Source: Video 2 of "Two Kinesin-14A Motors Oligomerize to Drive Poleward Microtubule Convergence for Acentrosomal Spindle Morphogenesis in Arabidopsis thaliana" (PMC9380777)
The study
Plant cells build spindles without centrosomes. The authors express GFP fusions of two related minus end-directed motors, ATK1 and ATK5, from their native promoters in the matching mutants, and film them in dividing cells to ask how they contribute to spindle organization.

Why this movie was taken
It is part of the basic description of where each motor is during division, here ATK5, in a living root cell of a seedling mounted in water, with no osmotic treatment described for this movie. The background is the atk5 mutant carrying ATK5-GFP. Left panel, green: ATK5-GFP. Right panel, magenta: mCherry-TUB6 (labelled mCherry-TUB), a beta-tubulin fusion marking microtubules. Both panels show the same field by confocal microscopy. The printed clock is min:sec and runs from 00:00 to 13:00; 27 frames imply about 30 s per frame. The scale bar length is not given for the movie; the matching figure uses 5 µm.

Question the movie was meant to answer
Where is ATK5-GFP relative to the nucleus and to microtubules as the cell divides, and does this change over time?

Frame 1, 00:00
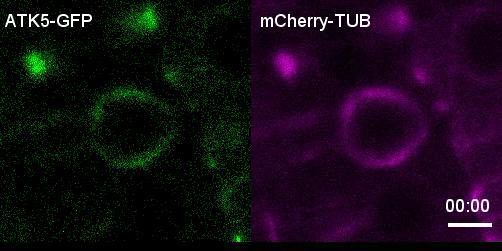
This Arabidopsis root cell is preparing to divide without centrosomes, so it has to organize spindle poles from microtubules that form around the nucleus. In plant cells generally, a cortical preprophase band marks the future division site while perinuclear microtubules gather into two polar caps. After nuclear envelope breakdown, these microtubules become a bipolar spindle. ATK5 is a kinesin-14, a family that crosslinks microtubules and moves toward their minus ends, which could help bundle them and focus poles. Here ATK5-GFP is expressed from its native promoter in the atk5 mutant, so the movie can show where the motor sits relative to microtubules and the nucleus as division proceeds.

The cell is probably in prophase. mCherry-TUB6 forms a continuous shell around a dark nucleus, so the envelope still keeps tubulin out. The shell is already uneven: two opposite arcs carry about twice as much tubulin as the flanks between them, probably the broad beginnings of polar caps. ATK5-GFP follows the shell more faintly and patchily, is strongest on the same two arcs, and is largely absent from the nuclear interior, which suggests it is already bound to perinuclear microtubules. Compact spots away from the nucleus carry both markers strongly. They may be preprophase band microtubules cut in cross-section, in this cell or a neighbour, but one optical plane cannot settle that.

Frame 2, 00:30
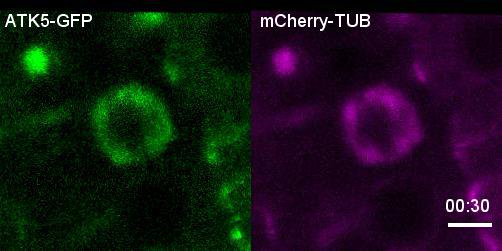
The perinuclear microtubules are now moving into the space the nucleus occupied, probably because the nuclear envelope is just breaking down. In 30 s the mCherry-TUB6 shell has become a broad, uneven band. Its outer edge has drawn in only slightly, while the tubulin-poor centre has shrunk markedly, so most of the thickening is inward. An intact envelope would keep tubulin out, whereas a breached one lets microtubules grow toward the chromosomes, which probably fill the remaining dark core.

ATK5-GFP broadens in the same way and now follows the tubulin band more continuously, as expected if the motor stays on these microtubules as they move in. Its brightening is weak evidence for recruitment, because ATK5-GFP signal also rises elsewhere in the field. A focus shift toward the top or bottom of the nucleus could also thicken the ring, so continued filling of the core would be the better test of breakdown. Neither marker yet shows two distinct poles.

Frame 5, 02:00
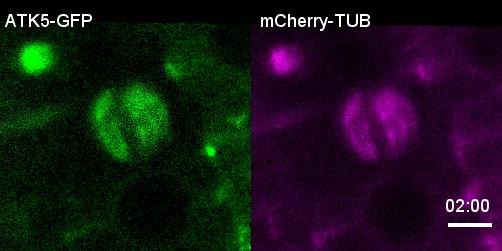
The cell is turning its perinuclear microtubule shell into a spindle within about 90 s, by building lengthwise bundles on either side of the former nuclear space. mCherry-TUB6 first enters that space unevenly by 01:00, gathers into two masses by 01:30, and by 02:00 forms two elongated sheaves flanking a narrow, slanted, tubulin-poor channel. The channel runs roughly between the two sides where the perinuclear shell was thickest at 00:00, so it probably lies along the spindle axis and the sheaves are side-by-side bundles rather than two half-spindles facing a plate. Unlabelled chromosomes probably fill much of the channel, not yet aligned, which fits early prometaphase. The continued filling supports envelope breakdown over a focus shift. The spindle remains about as wide as the nucleus was, and its ends are broad and open.

ATK5-GFP reorganizes together with tubulin, spreading along both sheaves and sparing the channel. That suits a crosslinker bound along the microtubules; it is not concentrated at either pole, and co-localization alone does not show that it drives the assembly.

The large compact spot persists after breakdown, when preprophase bands have normally gone, so my earlier suggestion that it belongs to this cell's band now looks unlikely.

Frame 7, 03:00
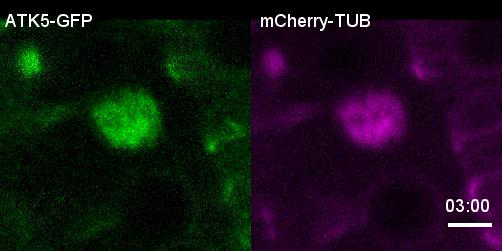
The spindle is compacting as microtubules fill the channel between its two lengthwise sheaves, which looks like prometaphase remodelling. At 02:30 mCherry-TUB6 resolves into several streaks parallel to the channel, which is now narrower and broken. By 03:00 the sheaves have merged into one mottled mass about a fifth smaller in section than at 02:00, shorter along the channel direction, which is probably the pole-to-pole axis, and slightly tapered on one side. Microtubules are probably growing among the chromosomes and being bundled together, with the small dim patches perhaps marking chromosomes.

ATK5-GFP follows the same streaks and then fills the compact mass, with no clear enrichment at a pole. ATK1 and ATK5 have been proposed to bundle spindle microtubules and pull the spindle shorter [PMC5827730], which could produce compaction like this, but the overlap does not show that ATK5 does so here. The compact spot outside the spindle also shrinks and dims in both markers by 03:00, so a focus shift or spindle tilt may explain part of the lost channel and narrower outline.

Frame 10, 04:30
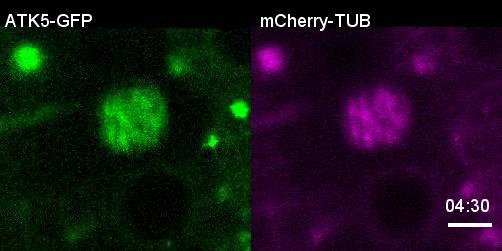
The spindle is organizing its microtubules into thicker bundles while holding its compact size, so the cell is probably still in prometaphase. The mottled mCherry-TUB6 mass gradually gains streaks, and by 04:30 several roughly parallel bundles, running in about the same direction as the earlier sheaves, are separated by tubulin-poor gaps within a blunter, blockier outline. Some bundles may be kinetochore fibres, and the gaps chromosomes or simply spaces between bundles. The poles remain broad, and no clear plate or chromosome separation is visible.

ATK5-GFP follows the same coarsening, most clearly on one side of the spindle, without collecting at a pole. This fits a motor bound along bundled microtubules, though it could be crosslinking them or merely following them.

The large compact spot outside the spindle brightens again in both markers, yet the wide channel does not return, which makes focus loss a weaker explanation for the earlier merger. Focus is still shifting, however. A separate spot brightens strongly in the ATK5-GFP channel with little matching tubulin, so it may be an aggregate or autofluorescence rather than motor on microtubules.

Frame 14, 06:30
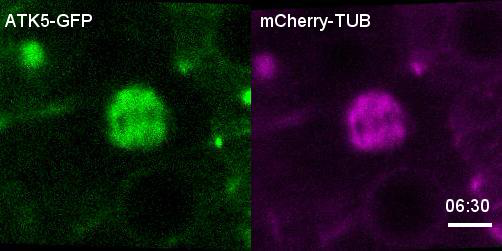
The spindle is drawing its microtubules into a denser, slightly narrower array, and the chromosomes may be starting to line up inside it. The coarse mCherry-TUB6 bundles blur by 05:00, reappear at 05:30 with a gap between them, and close into a compact mass by 06:00. By 06:30 this mass is brighter and dome-shaped, with one end more tapered than the other. Its remaining tubulin-poor patches lie in a broken row across the middle, roughly perpendicular to the earlier bundles. That is where chromosomes would gather as prometaphase approaches metaphase, but there is no chromosome marker and no clean plate yet.

ATK5-GFP becomes denser with tubulin and spares the same patches, so it still appears bound throughout the spindle rather than gathered at a pole. Its signal rises clearly from 06:00 to 06:30, but tubulin brightens too, so microtubule packing or better focus could explain this without extra motor per microtubule. Neither marker shows the halves separating, so anaphase has not visibly begun.

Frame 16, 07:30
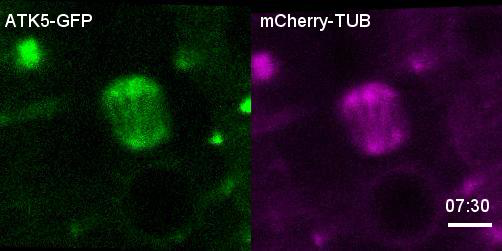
The spindle is now lengthening and clearing its middle, so the cell has probably passed through a brief metaphase and is entering anaphase. By 07:00 mCherry-TUB6 has opened into two dense end caps joined by lengthwise bundles with dark slots between them. By 07:30 the caps lie farther apart, leaving fainter, thinner fibres across the centre, and the spindle is roughly a fifth longer. In anaphase generally, kinetochore fibres shorten toward the poles while interzonal microtubules remain and the spindle elongates, which would produce this pattern. Chromosomes are unlabelled, so a stretched metaphase spindle is still possible.

ATK5-GFP is now visibly stronger near both broad poles than in the middle, its first clear polar bias in this movie, while it still marks the central fibres. Minus-end-directed movement would take it there, but tubulin is concentrated in the same caps, so the motor may simply be following microtubule density. The poles remain blunt despite its presence.

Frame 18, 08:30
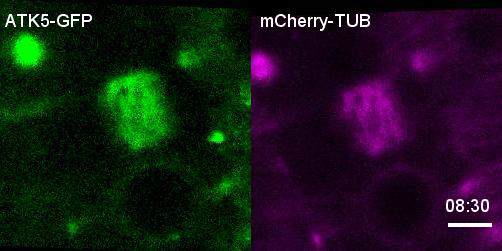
The cell appears to be continuing through anaphase: it holds its elongated spindle while microtubules refill the zone between the separating chromosome sets. mCherry-TUB6 caps are still slightly farther apart at 08:00 than at 07:30, then fade as distinct structures by 08:30, while lengthwise bundles thicken through the centre of a narrow, straight-sided body. The spindle stays about a fifth longer than at 06:30 and does not spring back, which favours anaphase over a metaphase spindle that stretched briefly. Shortening kinetochore fibres would thin the caps, and new or bundled interzonal microtubules would fill the middle. Small tubulin-poor gaps now lie just beneath one pole instead of across the middle as at 07:00, perhaps chromosomes that have moved poleward, but without a chromosome marker this remains an inference.

ATK5-GFP keeps its polar bias at 08:00, then spreads more evenly along the bundles by 08:30 and spares some of the same narrow gaps near one pole. Its bias therefore rises and falls with tubulin, which favours the motor following microtubule density over stable accumulation at minus ends. Its brightening is weak evidence for recruitment, since signal outside the spindle also rises.

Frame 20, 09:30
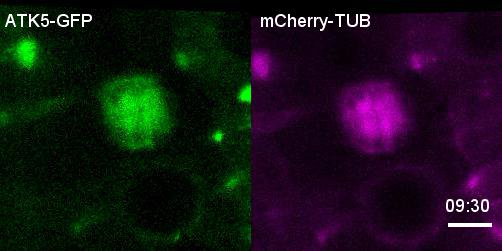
The cell is shifting its microtubules from the poles into the middle as anaphase ends, so the array that will separate the daughter nuclei is replacing the spindle. By 09:00 mCherry-TUB6 shows thicker lengthwise bundles through the centre. By 09:30 these form a bright central block, flanked at both ends by dimmer zones with a faint rim beyond. Those zones are probably where the unlabelled chromosomes lie now that kinetochore fibres have largely shortened, while interzonal microtubules multiply or bundle between them. The faint rims stay about as far apart as the poles were, so further pole separation contributes little here, and without a chromosome marker a tilted spindle could mimic part of this pattern.

ATK5-GFP follows the tubulin into the central bundles, reversing its earlier polar bias, and still faintly marks the rims. Accumulation at minus ends alone would not predict this. In other work ATK5 also accumulates at the plus ends of growing cortical microtubules [PMC5827730], and plus ends meet in the midzone, but following microtubule density would look the same.

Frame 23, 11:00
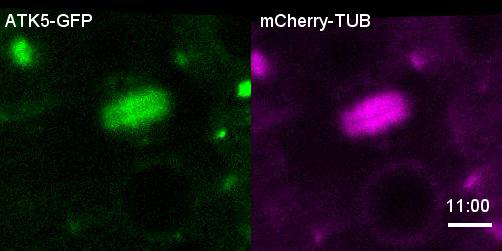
The cell has cleared microtubules from its spindle poles and packed them into the zone between the separating chromosome sets. This supports the anaphase call and makes a tilted spindle unlikely. From 09:30 to 10:30 the dim end zones and rims of mCherry-TUB6 fade; by 11:00 a dense block remains, short along the spindle axis and now slightly wider, by about a tenth, than the block at 09:30. Kinetochore fibres have probably depolymerized, while interzonal microtubules are bundled and perhaps newly nucleated. In plant cells such an array becomes the phragmoplast, which guides vesicles to build the cell plate. No clear midline gap is visible and outward expansion is only beginning, so this is late anaphase or a very early phragmoplast.

ATK5-GFP concentrates in the same block but lingers faintly at both ends after tubulin there has nearly gone. This could be motor on sparse polar microtubules, unbound motor or a difference in display contrast. Its main pool stays with the interzonal microtubules, so no lasting polar accumulation is evident.

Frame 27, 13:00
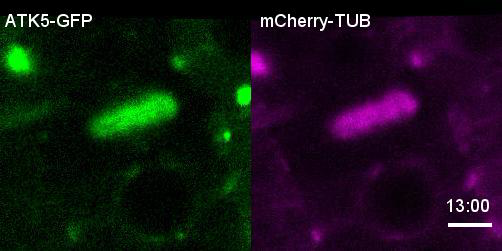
The cell has turned its interzonal microtubules into a young phragmoplast, which is now expanding sideways toward the cell cortex. This settles the choice I left open at 11:00. The mCherry-TUB6 block widens steadily by about a third across the division plane while thinning by about a fifth along the old spindle axis. New microtubules are probably nucleating at its edges while their outer ends, toward the daughter nuclei, shorten. Its centre has not cleared, so it is still a solid disc in section, and neither a lasting midline gap nor a cell plate is resolved.

ATK5-GFP widens and thins with this array, and its faint signal at the former poles falls to a low level by about 12:00, so the motor has no lasting polar pool. The phragmoplast's tubulin signal dims while GFP does not. Tubulin elsewhere does not dim, so bleaching alone is unlikely and the microtubules may be thinning out as the disc spreads; rising GFP background still makes this weak evidence for recruitment. Across the movie, ATK5 moves from perinuclear microtubules to spindle to phragmoplast, largely tracking microtubule density; what it does there would need the mutant comparison.

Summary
This root cell builds and dismantles microtubule arrays without centrosomes, and ATK5-GFP accompanies each one. At 00:00 microtubules surround the nucleus, thickest on two opposite sides that prefigure the spindle poles. From 00:30 they enter the nuclear space, probably as the envelope breaks down, and by 02:00 they form lengthwise bundles on either side of a channel that runs along the later spindle axis. The spindle compacts by 03:00, coarsens into bundles by 04:30, and by 06:30 has a broken dark row across its middle, where chromosomes may be aligning. At 07:00–08:00 two tubulin caps move apart and the spindle lengthens by about a fifth, the likely start of anaphase. Interzonal microtubules refill the middle from 08:30, and by 09:30 they concentrate between dim zones that probably hold separating chromosomes. Polar microtubules then disappear, leaving a compact interzonal block by 11:00. This becomes a phragmoplast, the array that guides cell-plate assembly, and expands sideways by 13:00. As a kinesin-14, ATK5 could crosslink and slide microtubules within these arrays, but its presence does not show that it drives the changes. Chromosomes are unlabelled, so stage timings before the phragmoplast are inferred.

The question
The movie answers the location question clearly at this resolution. ATK5-GFP is largely outside the nucleus and follows the perinuclear microtubules (00:00). It then spreads through the spindle (03:00, 06:30), is strongest near both poles in probable early anaphase (07:00–08:00), concentrates with interzonal microtubules (09:30) and marks the phragmoplast (13:00). Its distribution therefore changes as the microtubules reorganize, with no lasting polar pool. Whether ATK5 prefers minus ends, plus ends or overlaps is only partly answered, because tubulin density usually changes in the same places: at 07:30 the pole-to-middle ratio was about 1.2 for GFP and 1.0 for tubulin, a small excess that display scaling could affect. One cell in one optical plane, with no mutant comparison, cannot show what ATK5 contributes.

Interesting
The two tubulin caps move from about 30 to 50 pixels apart between 06:30 and 07:30, roughly two thirds, while the whole spindle lengthens by only about a fifth. Shortening kinetochore fibres would produce that difference, so most early chromosome movement may be poleward rather than pole separation. In the companion ATK1 cell the caps also move apart, but that spindle lengthens more. I am fairly sure of the cap movement, less of its cause. A histone or kinetochore marker with z-stacks would test it across several cells.

ATK5-GFP lingers faintly at the former poles around 11:00, when tubulin there has nearly gone, and falls to a low level by about 12:00. It could sit on sparse microtubules or be released motor. Confidence is low because display contrast may differ. Background-corrected GFP-to-tubulin ratios and photobleaching recovery would help.

A neighbouring nucleus has a clearer tubulin rim at 09:30 and 13:00 than at 00:00, with faint ATK5-GFP patches at its edge by 13:00. That cell may be building perinuclear microtubules before division, but focus drift could reveal the same rim. Confidence is low. Longer z-stack imaging with a cell-cycle marker would show whether it enters mitosis.

